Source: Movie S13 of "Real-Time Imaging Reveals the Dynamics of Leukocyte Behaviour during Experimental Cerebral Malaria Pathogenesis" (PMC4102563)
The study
The authors use 2-photon intravital microscopy through an open cranial window in anaesthetised mice infected with Plasmodium berghei ANKA. They film leukocytes in surface (pial) brain vessels and test how T cells affect them.

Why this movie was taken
It belongs to the adoptive transfer experiments. The mouse is an infected MacGreen×RAG-/- (no T or B cells of its own), filmed 7 days after receiving CD8+ T cells; the caption does not say whether these were naive or primed. Green is GFP, in the circulation mainly in monocytes and granulocytes; perivascular myeloid cells outside the vessels are also GFP+. Red is injected TRITC-dextran marking blood vessels. The transferred T cells are not stated to be labelled. Single x–y plane, one panel, scale bar 100 µm. The printed clock advances about 0.1 s per frame to 11.4 s, but the methods state 1 frame per second, so real timing is uncertain.

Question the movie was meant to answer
How do GFP+ cells behave within the brain vessels of this recipient, and how many interact with the vessel wall?

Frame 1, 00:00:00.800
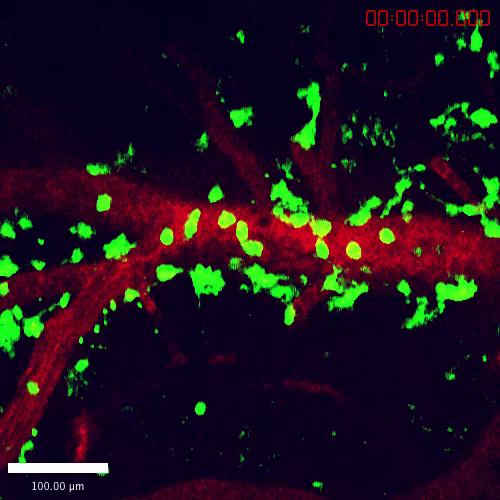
The system is a pial vessel on the infected brain, probably a venule given its wide, merging branches, with two myeloid populations separated by its wall. Within the TRITC-dextran-filled lumen, about ten compact, rounded GFP+ cells, roughly 15 µm across, overlap the plasma label. They are most likely monocytes: in infected mice of the same study, GFP+ cells held in brain vessels carry Ly6C and show no Ly6G stain. Along and beyond the wall, larger, irregular or elongated GFP+ cells are likely mostly perivascular macrophages, which normally sample material around vessels and stay in place.

Blood flow normally sweeps leukocytes past the endothelium. In inflamed venules, selectins slow them into rolling, and chemokine-activated integrins binding ICAM-1 and VCAM-1 can arrest them. In other work on this malaria model, brain endothelium raises ICAM-1 and VCAM-1 in an IFN-γ-dependent way, and CD8+ T cells and Ly6C-high monocytes accumulate in the brain and meninges, with the imaged T cells and myelomonocytic cells mostly in contact with the vessel lumen [PMC5131904]. RAG-/- mice lack endogenous T cells, so the transfer asks whether CD8+ cells alter myeloid behaviour at the wall; the transferred cells themselves cannot be identified here.

At the start of the recording the vessel holds many GFP+ cells, several clustered near the branch junction. Their compact outlines suggest slow or arrested cells, since fast-flowing ones would probably smear during scanning, but only later frames can separate rolling from adhesion. The dextran remains largely intravascular, so no gross leak is evident.

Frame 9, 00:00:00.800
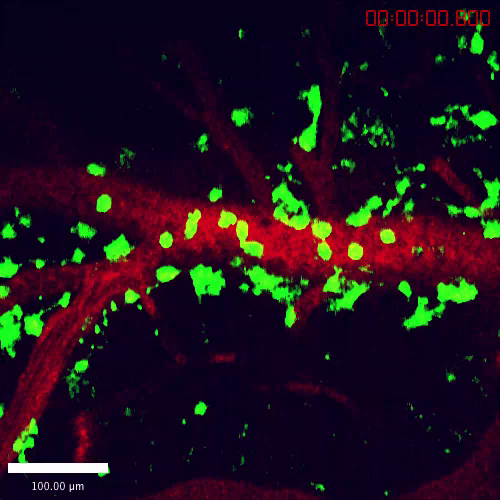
Most GFP+ leukocytes in the main vessel are now better described as arrested than rolling. The same ten or so rounded cells keep their places and spacing over eight frames, and most of their small shifts are shared by the perivascular cells, so they reflect tissue motion. Holding position against flow probably requires integrin bonds to endothelial ICAM-1 or VCAM-1. However, eight frames is only 0.8 s by the clock or about 8 s at 1 frame/s, too short to prove lasting adhesion.

The lower side branch shows that leukocytes still circulate. The rounded cell there at the start is gone by the next frame. Later an elongated GFP+ cell appears in this branch, lies about 30 µm farther from the junction one frame on, and by the frame after that is gone, while GFP has enlarged about another 55 µm away near the distal wall. This is probably one cell accelerating along the branch, drawn out along its length either by scanning or by shear; its identity across the last step is uncertain.

Perivascular cells stay put, as expected of resident macrophages.

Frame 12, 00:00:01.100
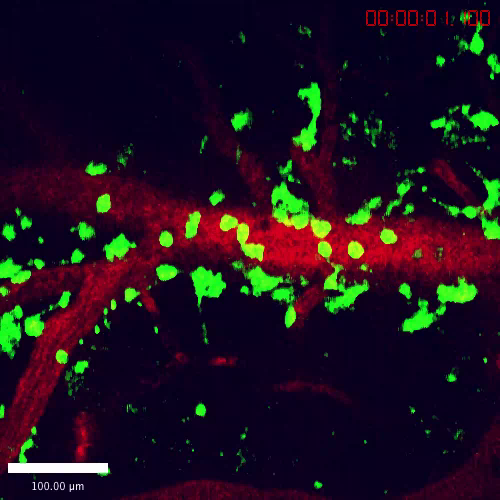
The lower side branch now gives the clearest evidence that leukocytes are rolling past arrested neighbours. After faint GFP flecks near its wall, a compact GFP+ cell resolves there, then advances about 20 µm away from the junction in the final frame step. At 1 frame/s that is about 20 µm/s, a speed typical of selectin-supported rolling; by the printed clock it would be about 200 µm/s, too fast for typical rolling. The GFP enlargement farther down this branch vanished in one frame, so it was probably a different passing cell.

In the narrower left branch, a GFP+ cell appears and seems to shift toward the junction. If both moved with flow, blood converges from this tributary and leaves through the lower branch, fitting a venule.

In the main vessel, the ten or so rounded cells still hold their places, consistent with firm integrin-mediated adhesion. Perivascular cells also remain in place.

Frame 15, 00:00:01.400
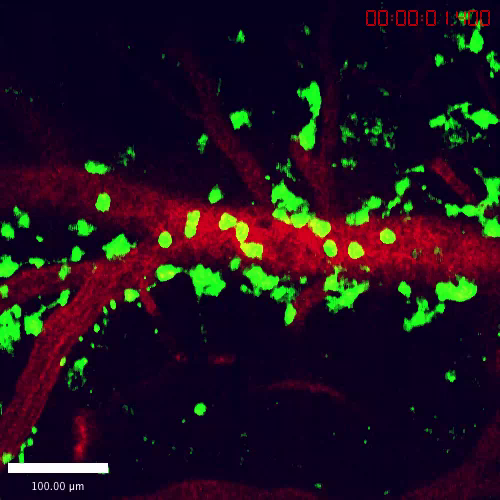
Leukocytes keep rolling through the two left-hand branches while most in the main vessel stay bound. The lower-branch cell moves about 28 µm farther from the junction in one frame, then leaves its place; GFP near the distal wall next may be the same cell. A small GFP+ spot later appears near where it started, perhaps another cell arriving.

In the narrower branch, a cell appears to travel along the wall toward the junction in steps of about 10–20 µm. Such repeated short steps fit selectin bonds forming and breaking, if frames are 1 s apart.

One rounded cell in the main vessel creeps about 6 µm away from the junction toward its neighbour, while the others hold. It is probably rolling slowly on weaker or fewer integrin bonds. If it is drifting downstream, main-vessel blood leaves the junction too, so the earlier idea that blood converges into the lower branch is not established. Perivascular cells remain in place.

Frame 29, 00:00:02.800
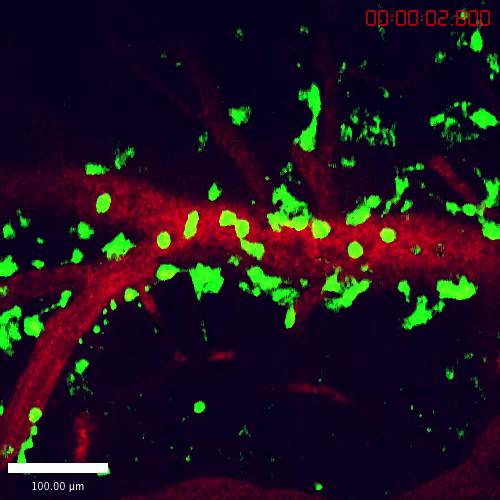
Most of the main-vessel leukocytes stay bound, but the slow mover has now lost its place. It rolls about 13 µm in two frames (roughly 6 µm/s at 1 frame/s), presses against its neighbour for about three frames, then slides round to its far side. One frame later a single cell remains at the neighbour's position and a small GFP+ cell lies about 115 µm downstream, gone in the frame after. The mover probably broke its last wall bonds and was swept off, although the link across that jump is not proven. The encounter did not dislodge the neighbour.

The upper tributary also delivers a leukocyte. A GFP+ cell in it moves about 45 µm toward the main vessel in one frame, and in the next GFP is added at the upstream edge of the perivascular cluster, just beside the tributary's mouth, where it remains. This cell has probably tethered as it entered the larger vessel, which also shows that the tributary drains into it.

About nine others hold position, extending firm adhesion to roughly 28 s at 1 frame/s, but only 2.8 s by the clock. In the lower branch one cell is followed over four frames, rolling about 21 and 18 µm per frame, then about 60 µm as its bonds probably fail. Perivascular macrophages remain resident.

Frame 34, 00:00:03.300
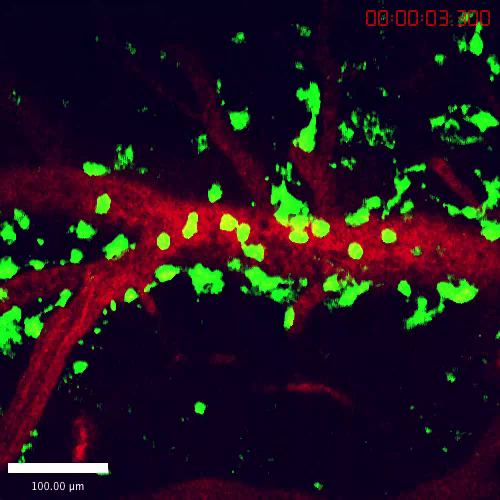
A recently tethered leukocyte is rolling along the wall beneath the perivascular cluster. The cell that had settled at the cluster's upstream edge, probably the one delivered by the upper tributary, stretches toward the lumen, then advances about 25-30 µm away from the junction along the cluster's luminal face over three frames. It stops against the cluster, about 20 µm short of the next bound leukocyte and slightly toward midstream. At 1 frame/s this is roughly 10 µm/s, which fits rolling as wall bonds release and re-form. The stretched intermediate makes one moving cell more likely than one leaving and another arriving. The direction matches the earlier slow mover, strengthening the case that main-vessel blood flows away from the junction.

The other rounded cells keep their positions, so movement is cell by cell, not a general loss of endothelial adhesiveness. In the lower branch, the rounded cell near the distal wall is gone within one frame, and no comparable cell follows. Leukocyte passage there is therefore intermittent, while lengthwise dextran streaks suggest red cells and plasma still flow. Perivascular cells remain resident.

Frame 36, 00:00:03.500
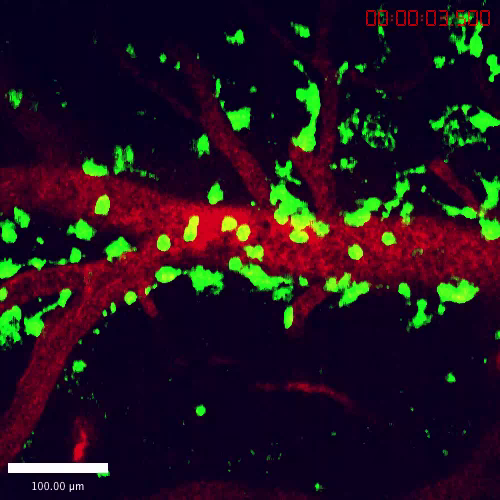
Adhesion remains the dominant state: the rounded GFP+ leukocytes across the main vessel hold their positions and spacing, and no further cell is released. The leukocyte that rolled along the cluster's luminal face is still where it stopped, so rolling has turned into at least a pause. Bonds at this part of the wall can therefore hold a cell again after letting it slip, probably through integrins re-engaging, though two frames cannot show lasting arrest.

A smooth, bright TRITC-dextran patch appears between bound leukocytes near the junction, while the rest of the lumen stays mottled, probably by red cells excluding the dye. At the same time the tributaries sharpen and myeloid cells outside the vessel brighten by about half, so the imaged plane has probably shifted. The patch may therefore be a plasma-rich layer at another depth coming into view, not a newly formed pocket. The mottling that replaces lengthwise streaks in the lower branch has the same limitation and does not show slower flow.

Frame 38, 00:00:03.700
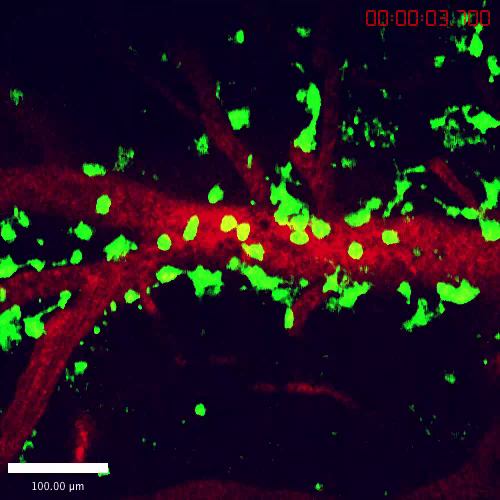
Firm adhesion persists: the main-vessel leukocytes keep their positions and spacing, now for about 37 s at 1 frame/s or 3.7 s by the clock. The recent roller also stays against the luminal face of the perivascular cluster, having held there for about four frames, so its pause is lengthening toward adhesion. Several cells look fuller together while some outside the vessel fade, which a small focus change explains better than spreading or new arrivals.

Flow continues around them. Lengthwise dextran streaks return in the lower branch, so slowing there is unlikely. The bright plasma patch near the junction becomes less uniform as the cells outside the vessel fade, which again ties it to the depth being imaged.

A slim GFP+ profile appears in the upper tributary near its mouth, probably another leukocyte in transit along the route that seems to feed the cluster. Seen only once, it reveals neither speed nor wall contact.

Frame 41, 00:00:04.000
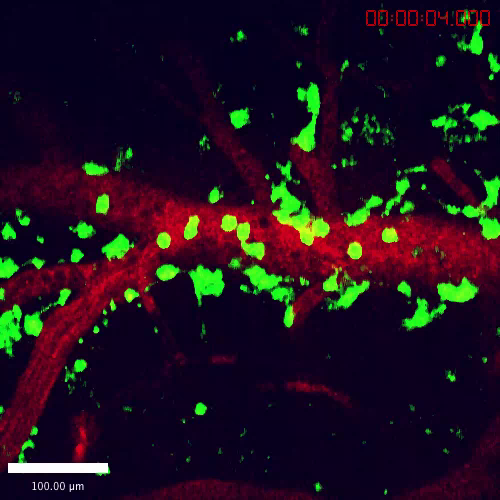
The leukocyte that had paused on the luminal face of the perivascular cluster is moving again. It holds still for one more frame, then shifts about 8 µm away from the junction over the next two and packs against the bound neighbour ahead. Cells around it do not share the shift, so this is not tissue motion. At 1 frame/s the speed is about 4 µm/s, fitting slow rolling on integrin bonds that break and re-form. It is fast for active crawling, so flow probably does the pushing. Having rolled, stopped for about six frames and then rolled on, this one cell shows that capture here is reversible. Its direction matches its own earlier movement and that of the first slow mover, again favouring main-vessel flow away from the junction.

The other bound leukocytes keep their places, so loosening is still cell by cell. The slim profile in the upper tributary vanishes within one frame, consistent with passage in flow. Persistent lengthwise dextran streaks in the lower branch further argue that its flow never stalled.

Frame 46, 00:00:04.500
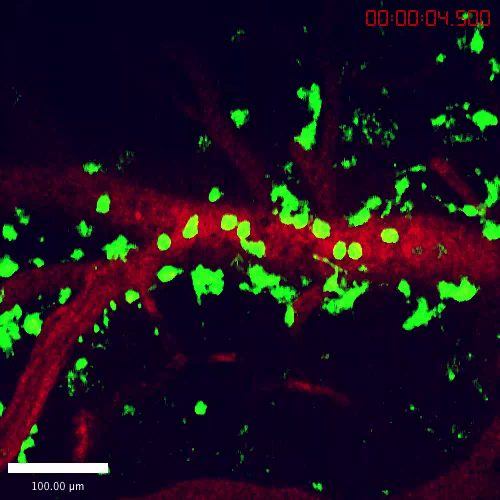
The leukocyte that had loosened beside the perivascular cluster is now rolling in a stop-and-go fashion. It slips past the bound neighbour it had packed against and moves about 35 µm farther from the junction, ending against another adherent cell. Its steps are uneven, roughly 4, 17, 5, 2 and 7 µm, as expected when a cell surges as wall bonds break and slows as new ones form. The average is about 7 µm/s at 1 frame/s, fitting slow rolling with selectins and probably partly engaged integrins; the clock's 70 µm/s would still allow selectin rolling.

Both neighbours hold their places, so contact neither dislodges them nor, for the first, captured the mover for long. Whether the second will stop it is open. This continuously followed path is the strongest evidence yet that main-vessel blood flows away from the junction. The other rounded cells stay adherent. A small GFP+ profile seen once in the upper tributary was probably a leukocyte in transit.

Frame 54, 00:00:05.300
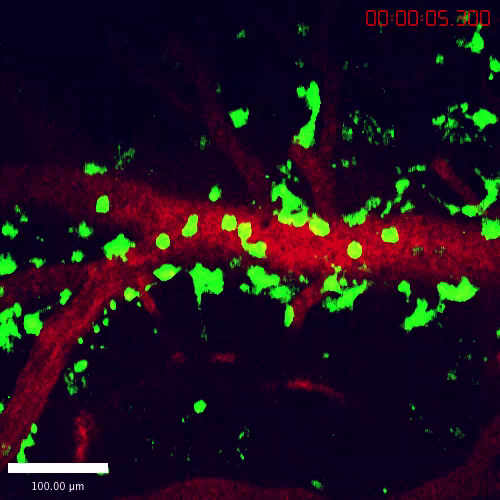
One leukocyte has gone from slow rolling to release, which answers the open question: its adherent neighbour did not stop it. The rolling cell closes on this neighbour and the two stay pressed together for several frames. A single cell then remains at the neighbour's position, while a compact GFP+ cell appears about 20 µm beyond it beside the next bound leukocyte, a jump of about 32 µm in one frame, and is gone one frame later. In that same frame, a GFP+ cell appears about 100 µm farther along the vessel. If this is the same cell, its last wall bonds probably failed and flow took it. Because the pair overlapped, the mover could have replaced its neighbour, but the cell left behind sits exactly where the neighbour was.

This repeats the first slow mover's encounter, down to the brief reappearance far downstream, supporting the view that it too was swept off. It also shows that pausing against an adherent cell need not become lasting capture, even on endothelium that holds others. The remaining rounded leukocytes stay bound, and perivascular cells stay resident.

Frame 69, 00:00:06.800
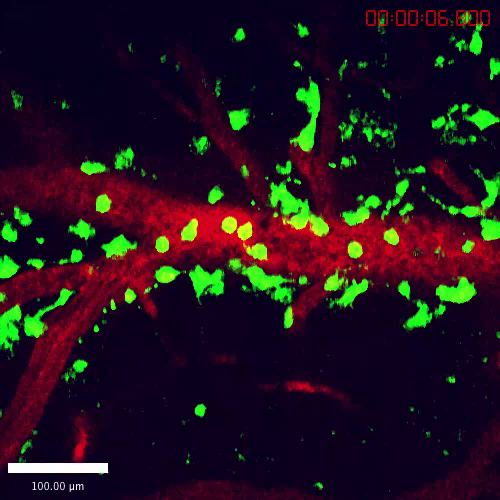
An additional leukocyte rolls the same route as the last, starting at the upstream edge of the perivascular cluster. GFP is added at that edge within one frame, swells toward the lumen, and a rounded cell separates into the stream, presses against the bound neighbour, slips past and reaches the next adherent cell. It covers roughly 65 µm in nine or ten frames, about 7 µm/s at 1 frame/s, fitting slow rolling on wall bonds that break and re-form. The cluster cell stays and the edge was bare one frame earlier, so the mover was probably a newly tethered arrival; where it came from is not seen this time.

The mover then slides round the second neighbour. By the last frame a single cell remains there and a small GFP+ profile appears about 115 µm downstream, suggesting release, though identity is unproven. The repeated route suggests this wall supports rolling, with adherent cells perhaps slowing passing ones.

The main-vessel residents remain bound. In the upper tributary, a small GFP+ profile settles at one spot and recurs there for about ten frames, unlike the earlier single sightings, so it is probably a cell lodged near the wall. A separate, elongated GFP+ cell is seen once farther up the tributary, near the end, probably in transit.

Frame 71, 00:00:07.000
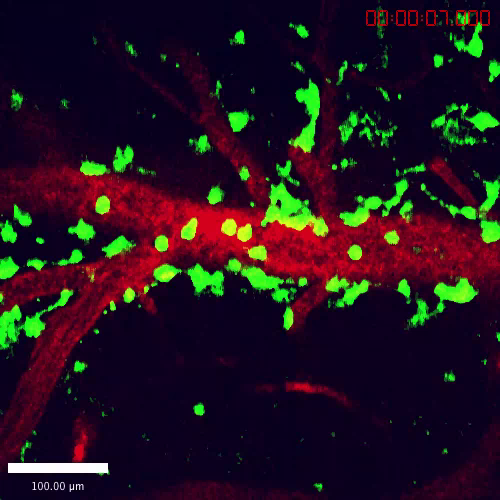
The small downstream GFP+ profile is gone one frame later, which fits a leukocyte carried off by flow after release, though it still cannot be linked to the previous rolling cell. The main-vessel residents stay in place, extending firm adhesion to about 70 s at 1 frame/s, or 7.0 s by the clock.

Along the luminal edge of the perivascular cluster, GFP that overlaps plasma first appears on the upstream side, beside the tributary's mouth, then merges into a continuous band. Because an elongated GFP+ cell was in that tributary two frames earlier, another leukocyte may have arrived and tethered here, as one did before. No separate cell has emerged, and perivascular cells change outline too, so a focus shift contributes.

The smooth, bright TRITC-dextran patch near the junction returns, again together with brighter tributaries and fuller cells outside the vessel, as it did at about 3.5 s. This coincidence makes a change in imaged depth the likelier cause than a new plasma-rich pocket, so it says little about flow. In the tributary, the small GFP+ profile persists throughout, supporting a lodged cell over one in transit.

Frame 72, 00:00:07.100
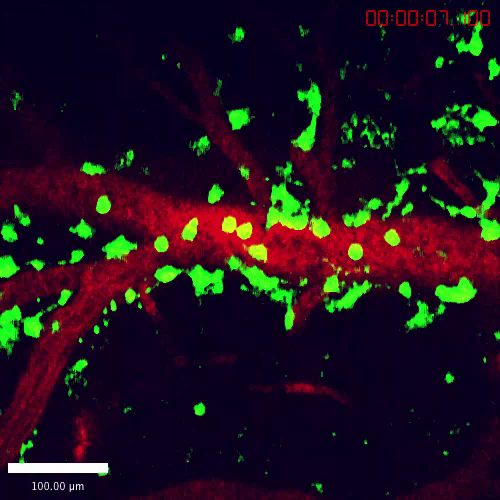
Firm adhesion still dominates: all nine or so rounded GFP+ leukocytes in the main vessel keep their places and spacing through this step, so no binding was lost and none visibly began to roll. The GFP band along the luminal edge of the perivascular cluster remains, but no cell separates from it, so tethering or rolling beneath the cluster is still unproven. The bound cell just upstream looks fuller in place, which is more likely focus than spreading.

The smooth, bright TRITC-dextran patch near the junction fades while the upper tributaries and perivascular cells dim in the same step. A shift in imaged depth explains all three, so the fading is not evidence that red cells have just re-entered the plasma there. That the GFP band outlasts the sharpest part of this shift slightly favours a real cell at the cluster's edge.

In the lower branch, a small GFP+ profile appears against the wall, perhaps a leukocyte arriving from flow; one sighting cannot show whether it is tethered.

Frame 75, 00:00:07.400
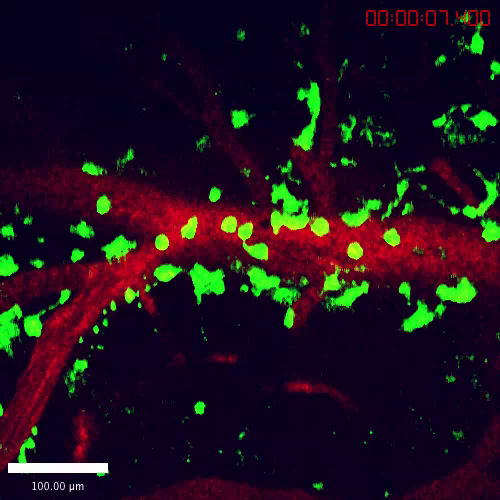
Adhesion still holds in the main vessel, and two bound leukocytes near the junction now look linked. The downstream cell tapers into a thin GFP+ strand reaching its upstream neighbour, and this persists for three frames. It may be a trailing uropod or membrane tether, which in other venules can help anchor cells against flow. Because neither cell moves, it was not stretched by displacement here; a faint process may simply have come into focus.

The GFP band beneath the perivascular cluster becomes lobed and a narrow gap opens between it and the bound neighbour, which looks rounder. A cell may be changing shape there, but none rolls away.

In the lower branch, the small GFP+ profile at the wall is gone after one frame as a rounded cell appears about 65 µm farther from the junction, itself gone one frame later. If it is the same cell, it was passing quickly rather than firmly tethered. Brighter lengthwise TRITC-dextran streaks there fit continued flow, although focus may contribute.

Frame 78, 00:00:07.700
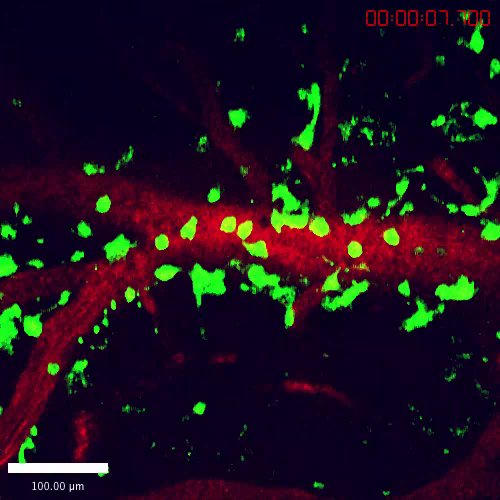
Leukocyte rolling resumes in the lower branch while the main vessel stays adhesive. GFP appears inside this branch near its wall, then a compact cell lies about 30 µm farther from the junction, and a frame later another 20 µm on. If this is one cell, it moves at 20–30 µm/s at 1 frame/s, matching the earlier rollers here and fitting short-lived selectin bonds. This is faster than the 4–7 µm/s movers in the main vessel, perhaps because it binds less or the shear is higher.

Its direction again suggests that blood leaves the junction by both the lower branch and the main vessel. My early argument that converging flow marks a venule is therefore weaker, although pial veins can interconnect.

The main-vessel cells hold position. The strand linking two of them persists, making a stable tether or uropod more likely than a chance focus effect. The GFP band beneath the perivascular cluster releases no cell.

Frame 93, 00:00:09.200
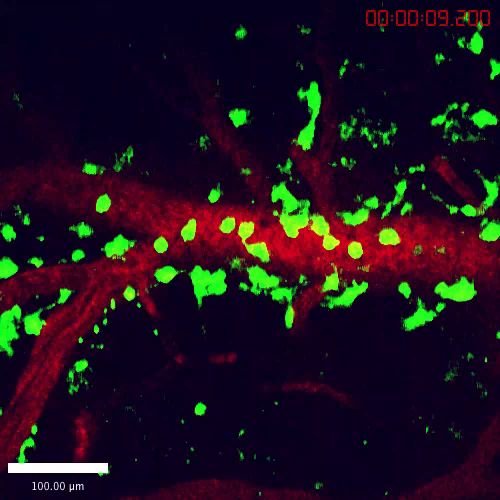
Another leukocyte has left the perivascular cluster's luminal edge and is rolling along the route used by the earlier movers, which supports the suspicion that the lingering GFP band there included a tethered intravascular cell. GFP is added abruptly at the upstream edge partway through, beside the tributary's mouth, so a further cell probably arrives. Several frames later a rounded cell bulges out, merges with the bound neighbour and emerges just beyond it, still about 10 µm short of the next adherent cell. Its steps of roughly 4-12 µm per frame fit slow rolling on bonds that break and re-form. A lobe still bulges from the cluster, perhaps a second loosely held cell. This site may repeatedly capture and release leukocytes, though local slow flow could also detain them.

Farther downstream, a separate GFP+ cell appears between the two next bound leukocytes and is against the far one a frame later, so more than one roller is now on this route.

In the lower branch, one GFP+ cell is followed over nine frames, rolling about 14 µm per frame along the wall, then about 28 µm per frame until it leaves, as if it lost bonds or met faster flow. Lengthwise dextran streaks show continued flow. The other main-vessel residents stay bound, and the strand joining two persists, further favouring a stable tether or uropod.

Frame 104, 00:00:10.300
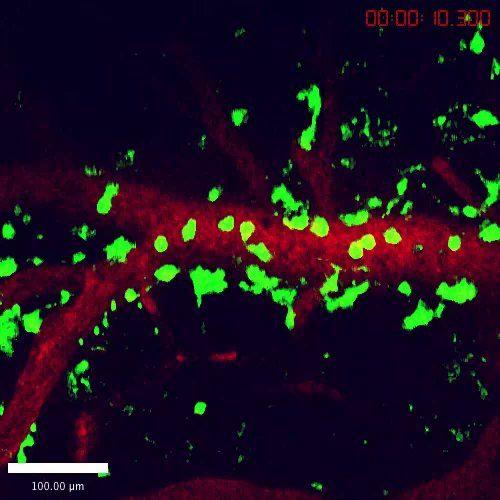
Leukocyte rolling has become busy: at least three rounded GFP+ cells travel in a loose train along the route used earlier, and a fourth is seen once between two bound cells. The lobe on the cluster's luminal edge disappears as a cell joins the stream, supporting a loosely held intravascular cell there. The rear cell waits beside an adherent neighbour, advancing about 8-10 µm in five frames, then surges past it, covering about 20 µm in two, nearly all of it in one frame. The cells ahead also alternate slow steps with jumps of nearly 30 µm, as expected when wall bonds repeatedly form and break. By the end, one lies about 135 µm downstream of the cluster's bound neighbour and another is gone, probably swept off.

The adherent cells on this path remain, and movers reappear beyond them, strengthening passage over replacement in the earlier encounters, though overlap hides identities. In the upper tributary, the small lodged GFP+ profile disappears early in this interval, so that cell probably let go or left the plane.

In the upper-left branch, a GFP+ cell advances toward the junction at about 9 µm per frame and meets a bound cell. This branch therefore probably feeds the main vessel.

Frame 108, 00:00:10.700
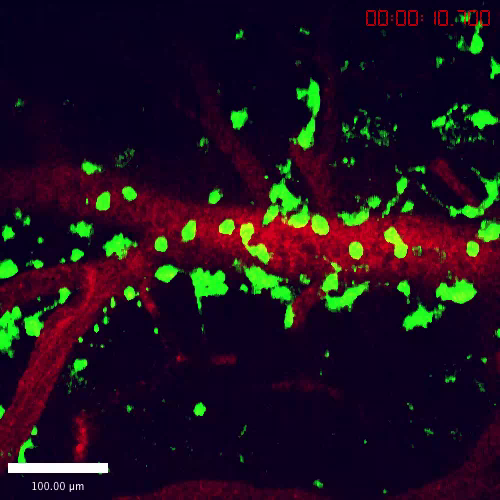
Rolling leukocytes are still passing adherent ones along the main-vessel route. One GFP+ cell leaves the neighbour it touched and advances about 8 µm per frame, slipping alongside the next bound cell without dislodging it or visibly slowing. The leading cell steps about 3, 2, 6 and 8 µm downstream, accelerating as its wall bonds probably thin out. At 1 frame/s, both speeds fit slow rolling.

In the upper-left branch, the arriving cell passes its bound neighbour, jumps about 16 µm in one frame, then holds still for the next three. This may be rolling turning into arrest, perhaps as chemokine-activated integrins engage, but three frames cannot distinguish arrest from a pause.

The upper tributary appears to deliver another leukocyte. A GFP+ profile lies in it near the mouth, and one frame later it is gone while an elongated GFP+ profile, about 55 µm farther on, touches the upstream luminal edge of the cluster, probably a newly tethering cell. The same sequence was seen twice before, so this site seems to be replenished by the tributary's stream. The remaining bound leukocytes keep their places, as does the strand joining two of them.

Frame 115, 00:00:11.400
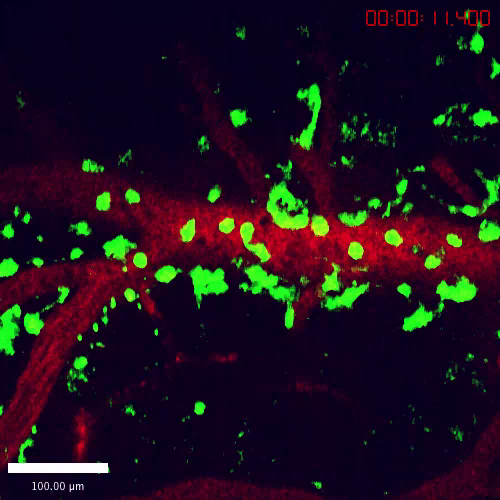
Adhesion in the vessel is reversible right up to the end, and one bound leukocyte at the junction now lets go. It holds for the first few frames, shifts only about 3-5 µm per frame, then surges about 18 µm toward the lower branch in the last frame, some 25 µm in all. Slow slipping followed by a sudden step fits the successive failure of its wall bonds, and its direction supports flow from the junction into that branch as well as the main vessel.

In the main vessel, the trailing roller slips past its bound neighbour, surges, then nearly stops, covering about 34 µm in seven frames; new wall bonds may be holding it. The leader leaves its place downstream. Another GFP+ cell appears just ahead of the slowed roller and advances about 8 µm in one frame. A lobe seen once on a bound cell upstream may be the same leukocyte, but that is unproven.

At the cluster, the elongated profile merges into the luminal band, and GFP appears again in the tributary, fitting continued replenishment. The paused upper-left cell creeps only about 4 µm, favouring near-arrest. Most other bound leukocytes stay put, so lasting adhesion and rolling coexist; the movie cannot show what the CD8+ T cells contribute.

